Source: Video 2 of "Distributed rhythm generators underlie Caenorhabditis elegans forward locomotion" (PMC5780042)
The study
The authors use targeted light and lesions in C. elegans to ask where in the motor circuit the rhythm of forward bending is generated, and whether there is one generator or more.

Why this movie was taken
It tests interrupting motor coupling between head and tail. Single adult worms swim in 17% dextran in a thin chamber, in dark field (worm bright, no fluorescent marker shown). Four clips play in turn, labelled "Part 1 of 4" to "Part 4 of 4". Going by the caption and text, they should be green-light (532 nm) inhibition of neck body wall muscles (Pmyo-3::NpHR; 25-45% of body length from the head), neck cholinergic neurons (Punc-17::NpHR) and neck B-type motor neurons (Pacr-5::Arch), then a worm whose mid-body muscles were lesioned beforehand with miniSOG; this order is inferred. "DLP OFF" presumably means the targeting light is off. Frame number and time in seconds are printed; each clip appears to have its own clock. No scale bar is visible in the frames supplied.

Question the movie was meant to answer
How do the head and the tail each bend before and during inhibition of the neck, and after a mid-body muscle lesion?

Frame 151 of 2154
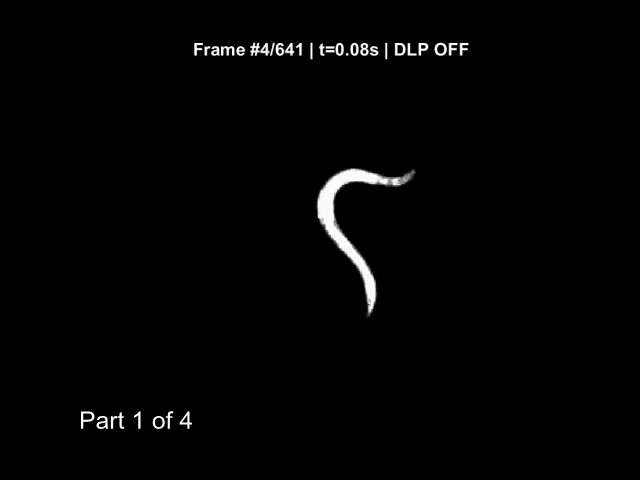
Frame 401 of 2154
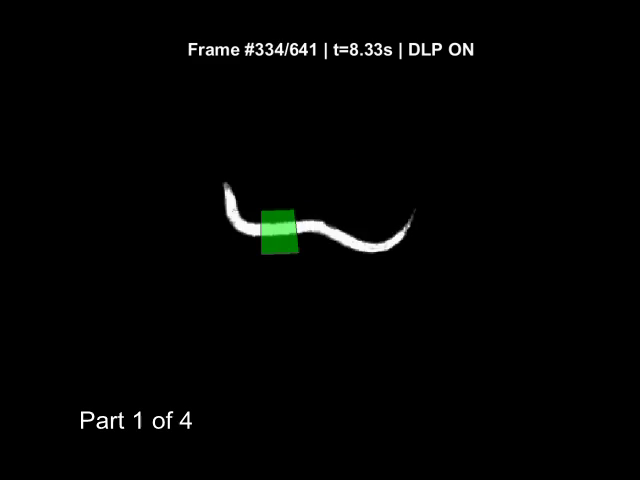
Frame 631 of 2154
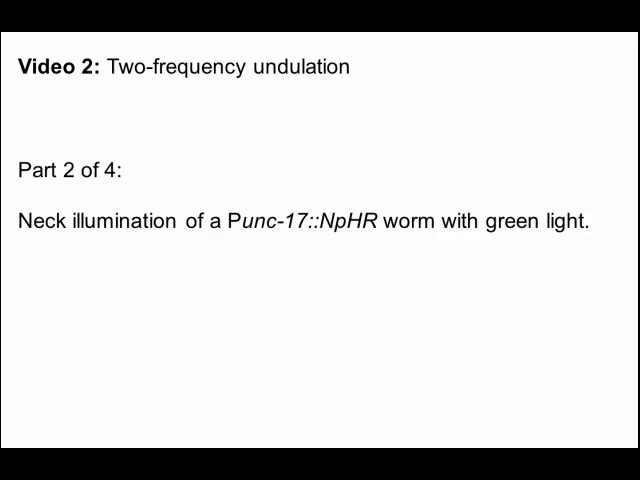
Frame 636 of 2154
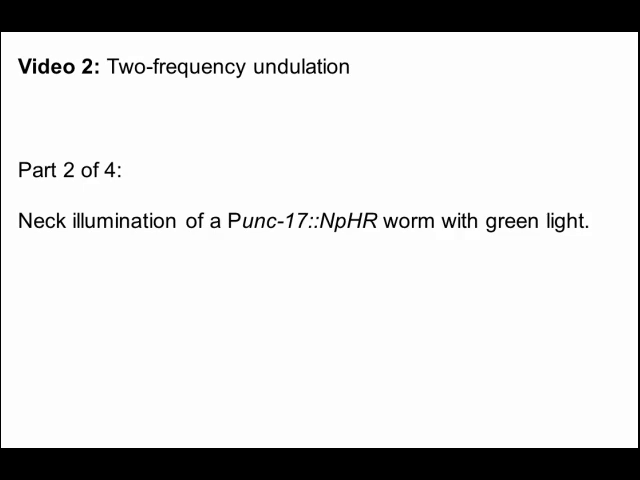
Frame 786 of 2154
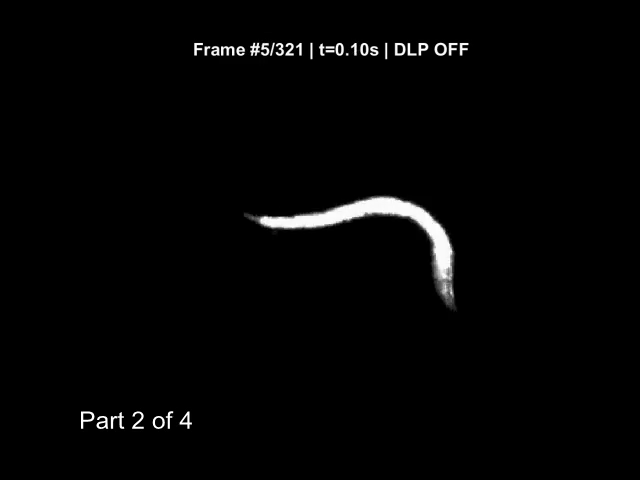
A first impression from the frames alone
The shared rhythm lies close to the arithmetic mean of the separated head and tail rhythms. Seen: worm 1 runs at about 1.2 Hz when intact and splits to about 0.4 Hz (head) and 1.8 Hz (tail), mean 1.1. Worm 2 runs at about 1.7 Hz, or 1.6 Hz after release, and splits to about 0.9 and 2.3 Hz, mean 1.6. The split is about 1.4 Hz in both, although one perturbation hits muscle and the other neurons. Established: two phase oscillators with equal mutual coupling lock at the mean of their natural frequencies, whereas a leader would impose its own. Inference: the tail may pull the head forward in time about as strongly as the head holds the tail back, so coupling would be two-way even though waves travel only tailward. Only two worms and a few head cycles support the numbers, so this may be coincidence.

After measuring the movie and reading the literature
Whole-worm rhythm falls between head and tail rhythms
When a worm's neck is silenced its head slows and its tail speeds up; in two of three worms in this movie the normal rhythm lies near the halfway point, but in a control worm from another movie it does not, so the halfway point is no evidence that the two ends pull equally.

A worm normally bends at one rate from head to tail. Silencing the neck splits it into a slow head and a fast tail. The first reader noticed that the normal rate lies near the average of the two and inferred equal pull in both directions.

The decisive tests, a regression over many worms and graded light, cannot be run on these movies. The one repeat available came out against the rule.

The numbers themselves are right, in 2 of 3 worms. Worm 1 swims at 1.2 Hz and splits to 0.43 and 1.86; average 1.15 (95% 1.02-1.32). Worm 2 swims at 1.65 and splits to 0.9 and 2.3; average 1.60 (1.38-1.90). These rest on 2.5 and 3 head cycles. Worm 1's average is only about 1.0 in the first half of the light, and worm 2's is 1.3 if measured at mid-body. Worm 3 separates too little to tell.

The mock control of Video 4 received the same neck-muscle inhibition. It swam at 1.40 Hz and split to 0.45 and about 1.5 behind the neck, average 0.99 (0.83-1.22), below the intact rate. In the paper's muscle trials the tail/head ratio runs from 0 to 5.6.

The deeper difficulty is that the separated rates may not be the natural rates of two free oscillators. In one worm lacking DB neurons the tail barely moves, yet the head runs at 1.25 Hz, near control. Inhibiting its neck muscles still drops the head to about 0.3 Hz. There was no visible fast tail to be released from. Part of the slowing may therefore be local: perhaps the head reverses when it senses enough bending, and a still neck delays that signal, as the threshold model of PMC8560089 would allow. That cause is inferred, not seen. It is one worm and 1.5 cycles; VB neurons remained, with weak mid-body waves before the light. A worm lacking both DB and VB had a slow head before any light, which fits drive from the body instead, or damage.

The qualitative core is in the source paper: an intermediate normal frequency, two-way coupling, entrainment of the head from mid-body and tail, and the comparison with leech. The exact-average claim is extra and not supported. Nothing here argues against two-way coupling; it argues against reading equal strength from the midpoint. What remains is a check: raw head frequency across the paper's DB-removed trials would show how far head slowing needs a tail rhythm. Most figure supplements were not opened.

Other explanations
1. Two-way coupling with a compromise frequency of unequal or unknown weights as the main cause of head slowing: about 35%. For: population head slowing (Fig 8A), entrainment of the head from mid-body and tail (Fig 8C-D), intact rate generally intermediate, slow head in the DB+VB worm. Against: the DB-removed worm with a still tail. Coupling itself is not in dispute.
2. Equal mutual coupling giving the arithmetic mean: about 5%. For: tail weights 0.54 and 0.55 (worms 1, 2). Against: mock control; mid-body value in worm 2; drift of both ends in worm 1 during light; worm 2's tail still carries the head rhythm. In theory the mean also requires coupling without directional phase bias, while intact worms carry a steady head-to-tail lag of 0.54-0.71 cycle.
3. Amplitude-frequency trade-off: about 8% as main cause. The paper proposes it for the tail. Against: bending rate is not conserved; head rms falls 31 to 22 per s (worm 1) and 29 to 15 (worm 2).
4. Sampling or tracking artefact: about 2%; intact R2 0.87-0.98 in worms 1 and 2.

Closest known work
Nearest: PMC5780042 (source, opened): same experiment, intermediate intact rate and two-way coupling. Left over: only the equal-weight midpoint, which is not supported, and the undiscussed head slowing in a DB-removed worm, which its Fig 5A already plots.
PMC8560089 (opened, passages): head rhythm as a relaxation oscillator switched by proprioceptive thresholds; a local route to head slowing, but neck inhibition and combined frequencies are absent from passages read.
PMC12193037 (opened, passages): gap junctions synchronise head and body units in a model; no midpoint rule in passages read.
Not opened, from search only: PMC6145852, PMC7986531, PMC4835419. Zheng et al. 2007 (leech) is known only through the source paper.

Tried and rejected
Geometric and harmonic means: rejected for worm 1; geometric not clearly for worm 2. Worm 3 as a third test: too little separation. Video 1, tail only: 1.24 Hz to 1.84 by zero crossings (2.1 by sine fit) with head muscles silenced, 1.14 to 1.43 with head neurons silenced; a faster free tail, no head value. Population midpoint from Figs 3E and 8A: trials cannot be paired.

